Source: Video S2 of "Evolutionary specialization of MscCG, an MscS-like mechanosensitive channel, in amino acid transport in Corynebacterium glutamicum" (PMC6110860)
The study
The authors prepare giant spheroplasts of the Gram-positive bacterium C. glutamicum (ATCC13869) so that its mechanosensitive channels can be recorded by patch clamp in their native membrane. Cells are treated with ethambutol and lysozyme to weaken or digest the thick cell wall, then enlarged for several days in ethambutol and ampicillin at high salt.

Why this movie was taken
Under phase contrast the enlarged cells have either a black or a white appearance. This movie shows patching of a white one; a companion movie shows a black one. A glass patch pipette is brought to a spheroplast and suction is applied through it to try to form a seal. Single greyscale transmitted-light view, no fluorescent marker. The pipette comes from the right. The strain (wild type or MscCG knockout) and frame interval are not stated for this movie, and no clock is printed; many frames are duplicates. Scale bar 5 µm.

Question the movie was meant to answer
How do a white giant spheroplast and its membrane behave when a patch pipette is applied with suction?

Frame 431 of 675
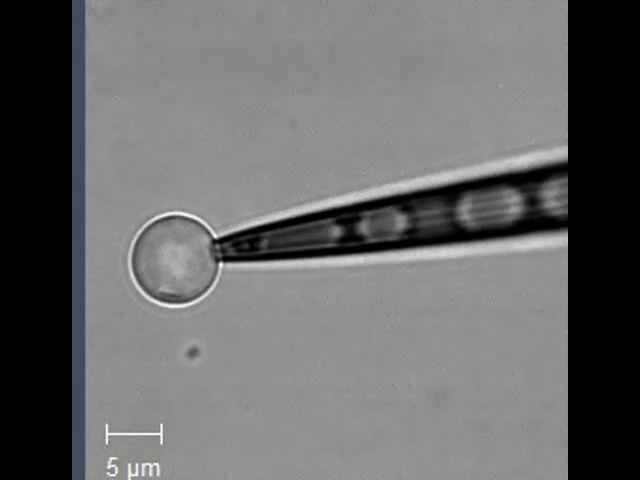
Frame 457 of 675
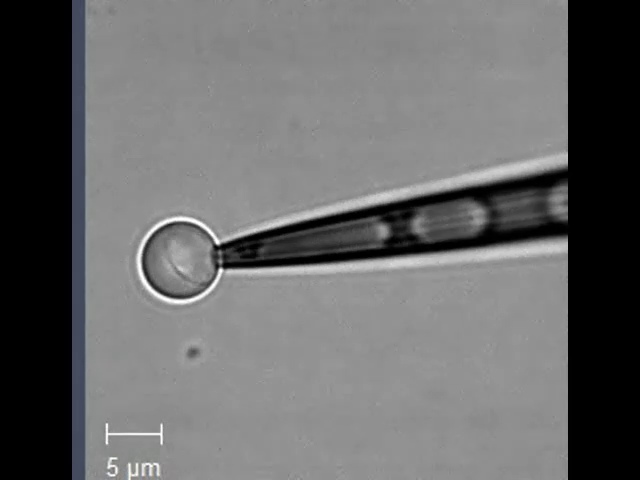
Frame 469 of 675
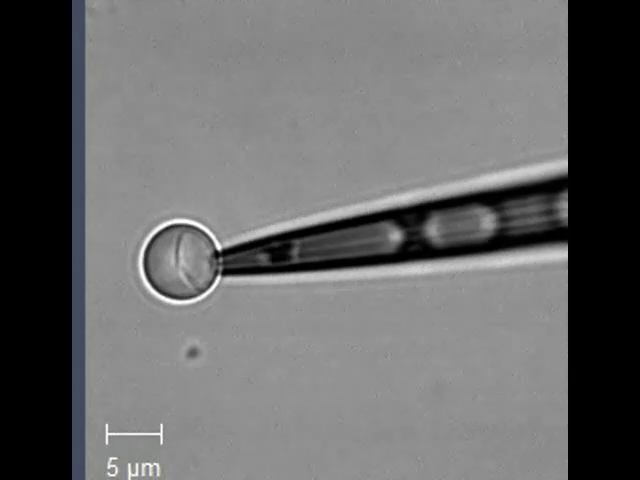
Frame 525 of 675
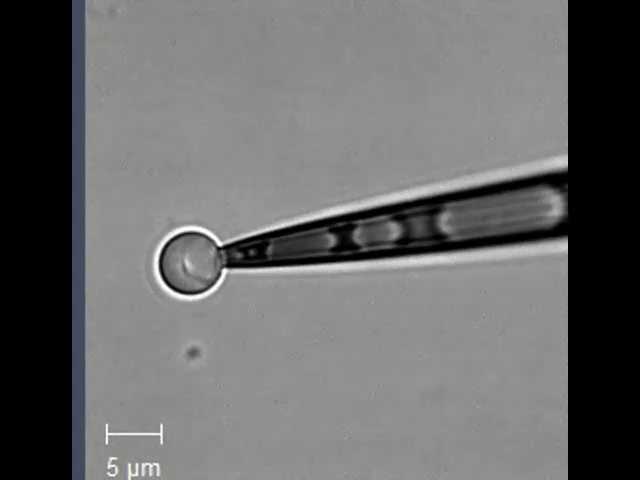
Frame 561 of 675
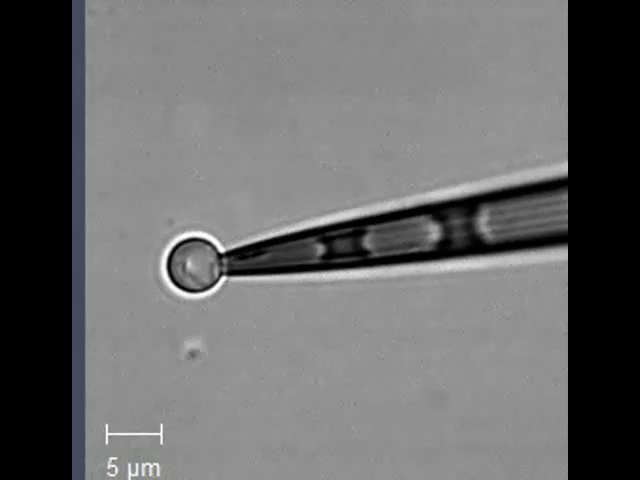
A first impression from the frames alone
Separately capped membrane pieces abruptly become continuous and then round up into one capsule. Seen: pieces with facing caps (frames 431, 482, 540) lose those caps and become one waisted body (frames 443, 501, 559), whose waist fills slowly to a smooth capsule (frames 457, 520-525, 578). The notes place four mergers near frames 443, 447, 491 and 553. At frame 501 long dark wedges flank the waist, as if bath fluid were trapped against the glass. Established knowledge: closed bilayers usually resist spontaneous fusion, and bacterial protoplast fusion normally needs a treatment such as PEG. Inference: high tension, flow compression, high salt or exposed lipid may permit fusion, or thin necks left by incomplete scission may reopen. The abrupt joining and slow filling resemble a pore opening followed by viscous relaxation under tension. Either answer matters: one implies easy bacterial membrane fusion, the other that the chain was never fully divided.

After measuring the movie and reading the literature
Sucked-in bacterial membrane capsules abruptly join inside pipette
One wall-weakened bacterium sucked into a glass pipette broke into a row of capsules, and four times two neighbouring capsules abruptly became one, first trapping the fluid between them as a ring against the glass that then suddenly passed into the next gap.

What starts the joining cannot be tested here: there is no membrane or content dye, no pressure trace and no clock. The joining itself is clear, in one cell and one movie.

A white giant spheroplast of C. glutamicum is drawn into a patch pipette and becomes a train of capsules separated by fluid gaps. In four of four mergers (443, 447, 491, 553) two facing domes vanish between consecutive decoded frames and a bright core joins the bodies. Gap brightness on the axis rises from 1-23 to 77-98 grey levels in one step, while other gaps in the same image stay intact. Focus or splicing would not do this.

All four merging gaps had lost the grey window at their centre. Six gaps were identified in that dark state; four merged, one was widened by a neighbour first, and one was still separate when the movie ended. Three gaps that kept the grey window were not seen to merge. Gap lengths of the two groups overlap, and no gap visibly thinned before opening. Closeness is therefore a tendency, and contact is not shown.

The first reader's slow filling of the waist needs correcting. A dark collar around the waist keeps its length, creeps towards the tip, and then vanishes within 2-4 file frames. At that moment, four times of four, the next gap towards the tip grows 1.5-2.1 fold. Its new volume is 0.77-0.92 of the two gaps added together, against changes of at most about 13% in those gaps beforehand. The likely reading is that fluid outside the capsules is trapped against the glass and then slips past the rear rim. Conservation is approximate: the sums all fall short, and one later gap grew by about 31% with no merger.

Fusion of closed bilayers and re-opening of a tether left by unfinished scission fit equally well; I give each about 0.45. The soft anionic membrane and 40 mM magnesium make fusion plausible. Against it, magnesium failed to fuse Deinococcus outer membranes, calcium alone is a weak fusogen for anionic giant vesicles, and closed pieces were never demonstrated. Sudden moves of the column accompany drainage, so operator suction may set the timing.

The other three movies show single caps only. The paper reports 'frequent vesiculation' for this movie; the passages read, Figs 2-4 and the supplement show no rejoining. The nearest opened work is calcium-driven fusion of giant anionic vesicles (PMC13507246). What is left as new is modest: rejoining, repeated four times, inside a patch pipette, and the handing on of the trapped fluid.

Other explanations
(1) A thin tether left by incomplete scission opens into a wide neck, about 0.45. For: pieces come continuously from one cell, with thread-like structures near the tip; closeness of caps could also favour neck opening; the unthinned dark core before merging is at least as compatible with a hidden tube as with contact. Against: no line is seen across the dark gaps, but a sub-resolution tube would be invisible. The movie cannot separate this from fusion.
(2) Local rupture and resealing of opposed caps, about 0.08. Body volume from before joining to after drainage: 67.7k->65.1k, 126.9k->148.9k, 60.9k->59.3k px3, so no gross loss, but the third-merger value rises 17% and precision is poor.
(3) Focus, splice or compression artefact, about 0.02. Against: four repeats, intact gaps in the same frames, and enlargement of the neighbouring gap.
A manual suction change could set the timing: drainage falls with jumps of the whole column near 451-455, 509-513 and 557-561; pressure is not recorded, so not tested.

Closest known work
Nearest opened: PMC13507246 (passages), protein-free fusion of anionic giant vesicles by calcium, with tension tested. Same: cell-sized anionic membranes joining without fusion proteins. Differs: synthetic lipids, calcium, and lipid and content readouts that this movie lacks. PMC6110860 (source, passages opened): vesiculation in this very movie, no rejoining in what was read. PMC7582836 (passages): review citing calcium-induced outer-membrane fusion of Deinococcus grandis spheroplasts, not with 200 mM Mg; outer membrane and culture, not suction. PMC7264237 (passages): flexible, viscous bacterial plasma membranes under micromanipulation; no joining of aspirated pieces in those passages. PMC9861469 (passages): C. glutamicum vesicles fused with liposomes by mixing, dehydration and rehydration. Abstracts only: PMC7615193 and PMC5608890 (tension and fusion steps), PMC3211838 (nanotube between vesicles, for the tether rival), PMC9536516 (E. coli-vesicle electrofusion). Left as new: repeated rejoining of pieces of one bacterium inside a patch pipette, and the handing on of the trapped fluid to the next gap.

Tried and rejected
Focus or splice artefact: rejected. Gap thinning before merger: looked for, not found, which goes against a visible approach to contact. A gap-length threshold: rejected, merging and unmerged ratios overlap. Slow filling of the waist: rejected. Strict volume conservation: not shown; transferred sums come to 0.77-0.92, always below 1. Counting cap tips in both gaps would push this way but was not corrected. The gap after merger 3 also grew from 45.8k to 59.8k px3 (about 31%) over frames 517-675 with no merger, while that after merger 4 stayed at 32.5-34.9k. Merger 4 in a check used half a gap; corrected in a check. The automatic tracker caught half-gaps and its tallies were discarded. Real time and viscosity: frame interval unknown.

